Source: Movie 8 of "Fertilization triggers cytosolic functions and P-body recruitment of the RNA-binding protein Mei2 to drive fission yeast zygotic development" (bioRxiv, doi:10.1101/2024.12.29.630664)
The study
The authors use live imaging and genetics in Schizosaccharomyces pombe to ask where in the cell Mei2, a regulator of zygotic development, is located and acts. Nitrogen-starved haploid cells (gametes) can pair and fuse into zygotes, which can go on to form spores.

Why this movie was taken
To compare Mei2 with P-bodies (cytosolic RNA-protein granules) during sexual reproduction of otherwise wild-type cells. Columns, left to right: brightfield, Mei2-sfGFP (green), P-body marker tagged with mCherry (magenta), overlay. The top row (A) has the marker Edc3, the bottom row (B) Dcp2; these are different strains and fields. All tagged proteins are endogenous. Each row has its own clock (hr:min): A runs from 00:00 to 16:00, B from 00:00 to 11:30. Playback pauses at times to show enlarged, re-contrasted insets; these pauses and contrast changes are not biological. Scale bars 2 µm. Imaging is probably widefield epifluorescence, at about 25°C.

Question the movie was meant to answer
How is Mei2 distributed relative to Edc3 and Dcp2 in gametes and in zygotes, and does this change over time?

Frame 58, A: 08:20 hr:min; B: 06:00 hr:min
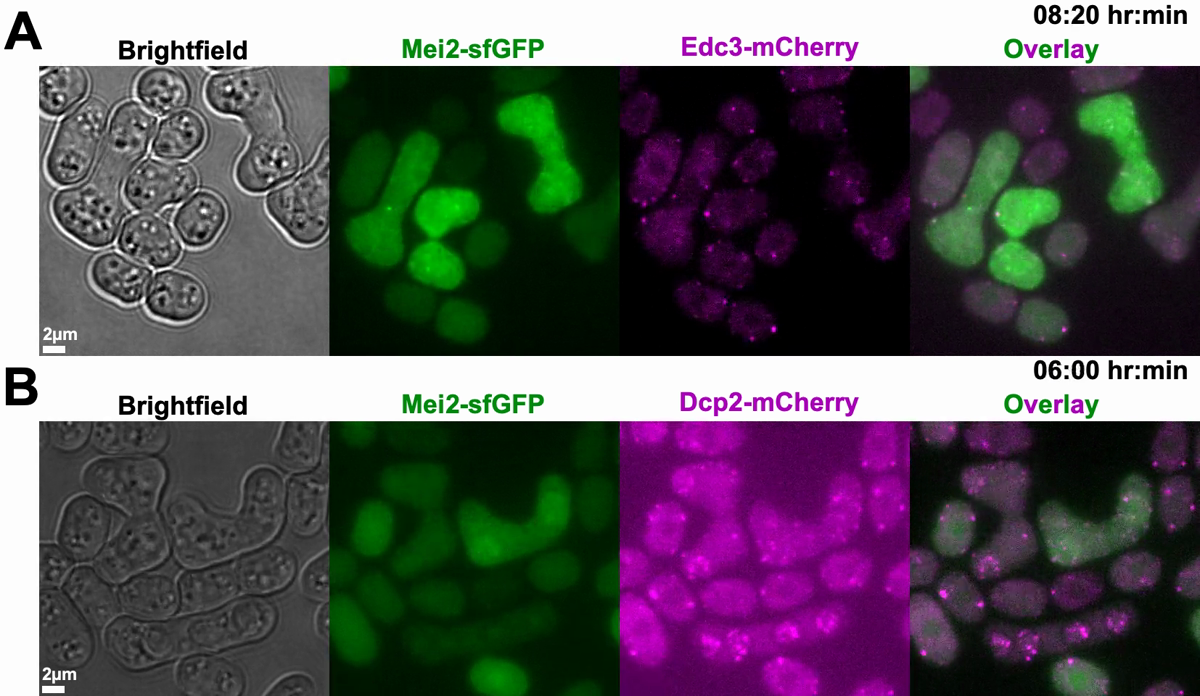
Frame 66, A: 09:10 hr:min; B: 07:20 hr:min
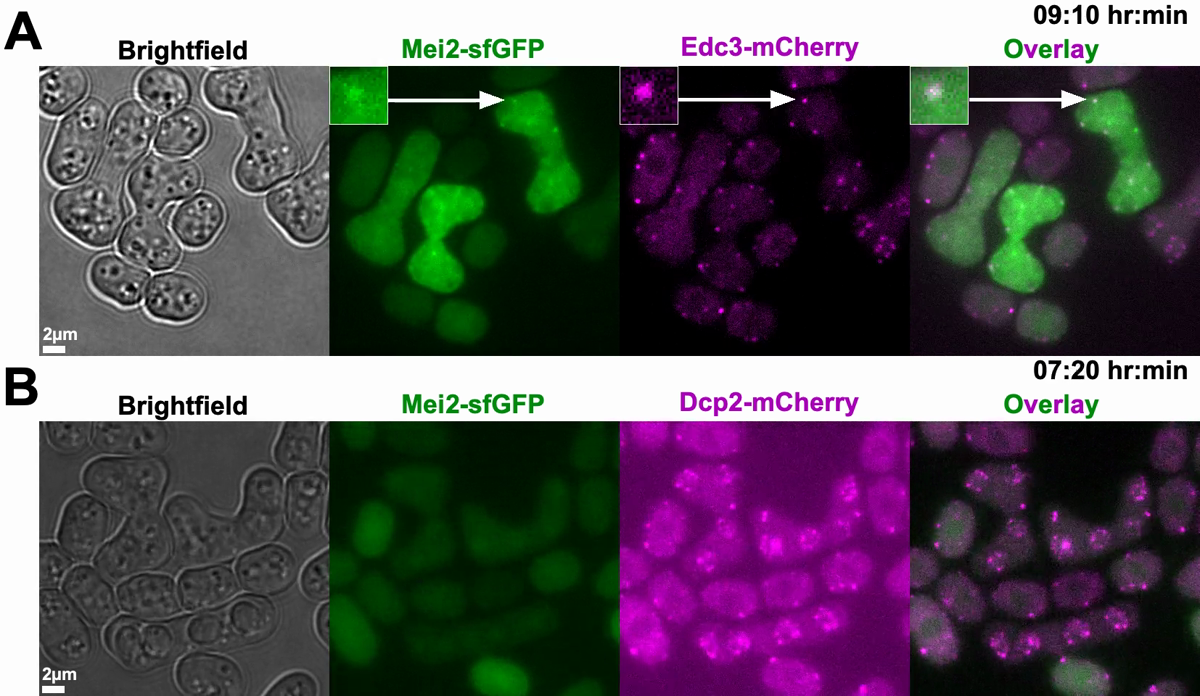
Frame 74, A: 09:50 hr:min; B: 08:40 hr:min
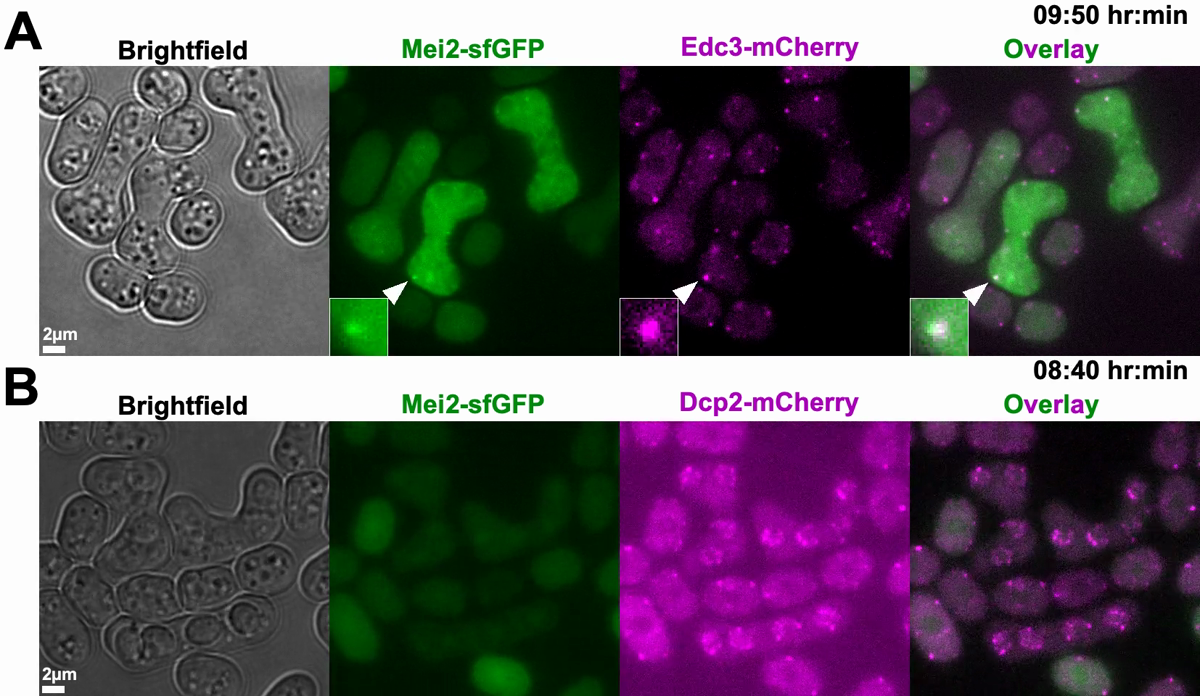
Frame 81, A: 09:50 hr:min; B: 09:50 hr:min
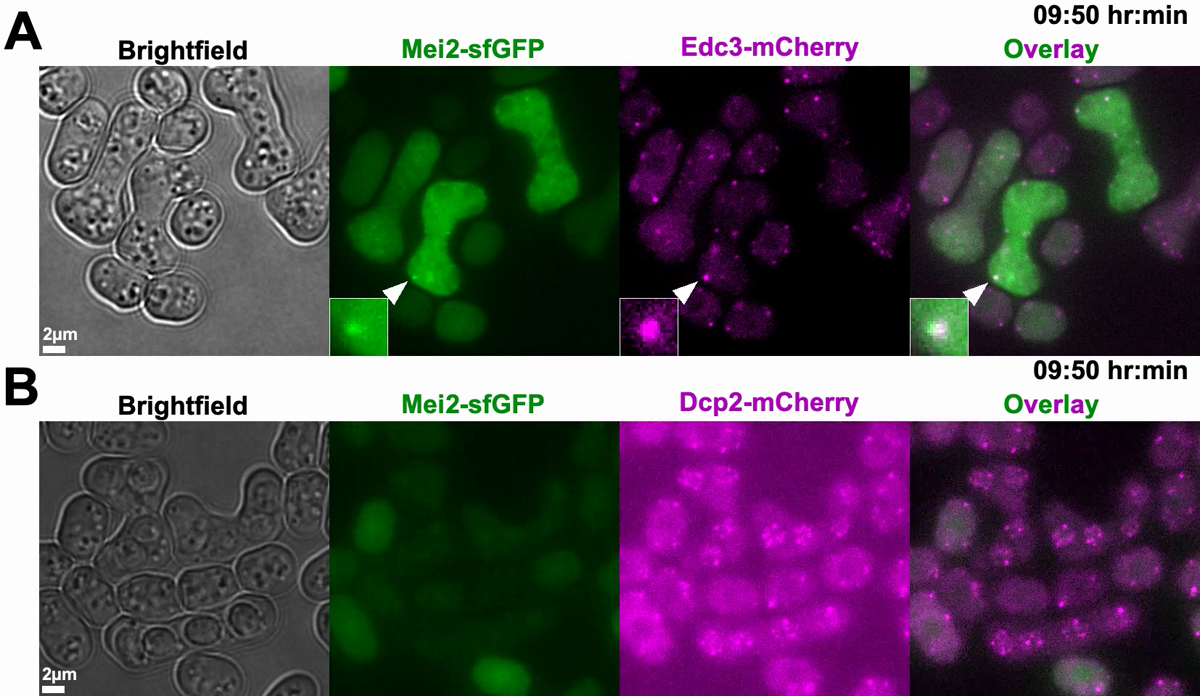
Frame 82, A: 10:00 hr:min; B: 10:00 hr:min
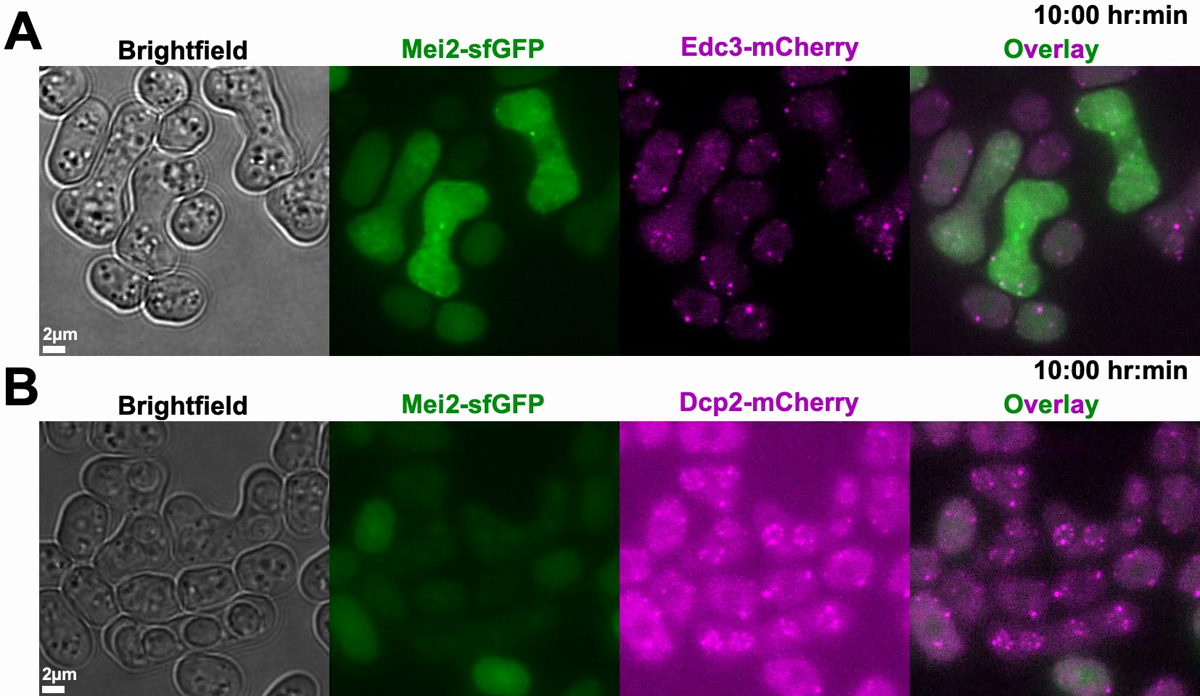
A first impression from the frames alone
Zygotes clear Mei2 in a steep late-meiotic step while unmated cells keep it. Frames: each followed zygote drops sharply within roughly half an hour to an hour (B 05:30 to 06:40; A 10:00 to 10:50, 12:20 to 12:50, 14:10 to 15:00). Unmated cells in the same light stay bright, and some in row A brighten. Inference: Mei2 is degraded on schedule around the second meiotic division, perhaps through an APC/C activator, possibly so that it does not persist into spores. A drop in synthesis alone would need a very short Mei2 half-life.

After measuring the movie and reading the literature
Fission yeast zygotes abruptly lose Mei2 at meiosis II
Fission yeast zygotes lose about half or more of their remaining Mei2, the protein that launches meiosis, within an hour as the second meiotic division ends, whereas unmated neighbours fade slowly or not at all.

What cannot be decided here comes first: no experiment in this material separates destruction of Mei2 from a stop in its synthesis, and none perturbs the proteasome, APC/C or autophagy. What follows is about when and in which cells the signal falls.

The observation holds. In Movie 8, 7 of 7 zygotes lose half or more of their Mei2-sfGFP within one hour (x0.37-0.50), against x0.86-0.95 per hour before and x0.82-0.87 after; 0 of 10 unmated cells show such a step. The steps occur at different times in one field with flat background, so lamp, bleaching or rescaling cannot produce them. "Unmated cells keep it" is too strong: 6 of 10 drift down to 44-80% of peak.

Two other movies carry a nuclear marker. In 5 of 5 zygotes (three in Movie 2A, two in Movie 3A with Mei2-NLS-sfGFP) the fall begins in the frame of the final NLS-BFP dispersal or the next ten-minute frame, and ends as small nuclei reform. I read this dispersal as the transient loss of the nuclear barrier in anaphase II. At the earlier two-nucleus stage Mei2 is still bright. mCherry in the same zygotes is nearly constant. The first reader's "around the second meiotic division" is right and can be narrowed to anaphase II/meiotic exit.

Controls agree, with limits. Two of two mei4-delta zygotes show no step until their panel freezes. The authors' mei3-delta zygotes stay high to about 340 minutes (n=18). One fus1-delta pair fades slowly to 58%, and cyc-delta5 ends too early. In Movie 9, two of four wild-type zygotes had not stepped when the movie ended. In SMS cells, which lack pat1, two zygotes show a step near a clipped floor and most decay smoothly. Pat1 therefore stays open.

Destruction is the likelier cause, because a half-time near 10-12 minutes follows hours of slow decline. The APC/C idea is untested; release of proteasome Rpn11 at the same moment shares only the timing.

The paper already says Mei2 "undergoes degradation at sporulation" in SMS cells (Fig. S5C) and shows a dark four-nucleus zygote (Fig. 2D); its wild-type plot stops before the step. Fig. 1C reports the same for Mei3. Figs. 4 and 5 show stills of foci. Proteasomal control of Mei2 is known in vegetative cells, and budding-yeast Rim4 is cleared in meiosis II. What is added is abruptness, timing to anaphase II, and no step in two mei4-delta zygotes. Photoconvertible Mei2 with mes1, mfr1 and proteasome mutants would decide the mechanism.

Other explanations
1) Synthesis shut-off with already fast turnover. For: not separable here; levels fall slowly beforehand. Against: needs turnover of about 10 min before the step and abrupt loss of translation. About 25%, including mixtures.
2) Bleaching, focus, display or volume. Against: steps are asynchronous in one field, background flat, mCherry flat in the same cells in 5 of 5. Below 2%.
3) sfGFP dimming (for example by pH) without protein loss. Against: mCherry flat. For: mCherry is less pH-sensitive (established knowledge), so not excluded. About 5%.
4) Autophagy as for Rim4, or release of the nuclear proteasome (Rpn11) into the cytosol at anaphase II, or APC/C with a meiotic activator: routes within the leading explanation; only timing speaks for them, and none is tested.
5) Pat1-dependent re-phosphorylation and Ubr1-type turnover: weakly opposed by 2 SMS zygotes with a step, but left open because most SMS cells decayed smoothly. About 15%.
6) Redistribution after the barrier opens. Against: whole-zygote signal falls.

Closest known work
Nearest: the source preprint (opened), which already calls it degradation at sporulation in SMS zygotes. Left as new: the abrupt kinetics in wild type, the timing to anaphase II, and no step in 2 mei4-delta zygotes.
Nearest elsewhere: PMC13322200 (opened passages): budding-yeast Rim4, an RNA-binding meiotic regulator, rapidly degraded in metaphase II; autophagy substrate; needed for meiotic exit. Same kind of event; different protein and organism.
PMC7712896 (opened passages): fission-yeast proteasome subunit Rpn11 moves to the cytosol at the anaphase II barrier loss. Same time window; Mei2 not in the passages read.
PMC5614563 (opened passages): Mot2 and the proteasome limit Mei2, with Ubr1 the main E3, in vegetative cells. It cites Kitamura 2001 and Otsubo 2014 (not opened).
PMC7469465 (opened by keyword; Mei2 not found): meiosis I versus II proteome.
PMC7815208 (opened passages): SMS system; no late Mei2 loss in the passages read.
PMC7859202 (abstract only): mamRNA/Mmi1-directed Mei2 downregulation in mitotic growth.

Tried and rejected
Rejected: bleaching, focus and rescaling; a step at meiosis I.
Withdrawn after checking: that SMS zygotes show the step generally, hence that Pat1 and the mei2 promoter are dispensable (two zygotes only, near a clipped floor); that unmated cells broadly keep Mei2 (6 of 10 lose 20-56%, slowly); that all fus1-delta pairs stay bright (one falls to 58%); that the step precedes visible spore walls (not measured).
Set aside: cyc-delta5 (frozen at frame 51); mei4-delta after frame 71 (frozen); a Movie 9 unmated ROI at x0.49 beside the inset pause (frame 25; it ends at 50 of 53); mei2 levels in the mei3-delta row of Movie 2 after frame 109 (frozen); Movie 10A border peaks in a check (white page). In Movie 3A, unmated ROIs u1 and u2 fluctuate or fall about 35-45%, slowly or with cell drift.

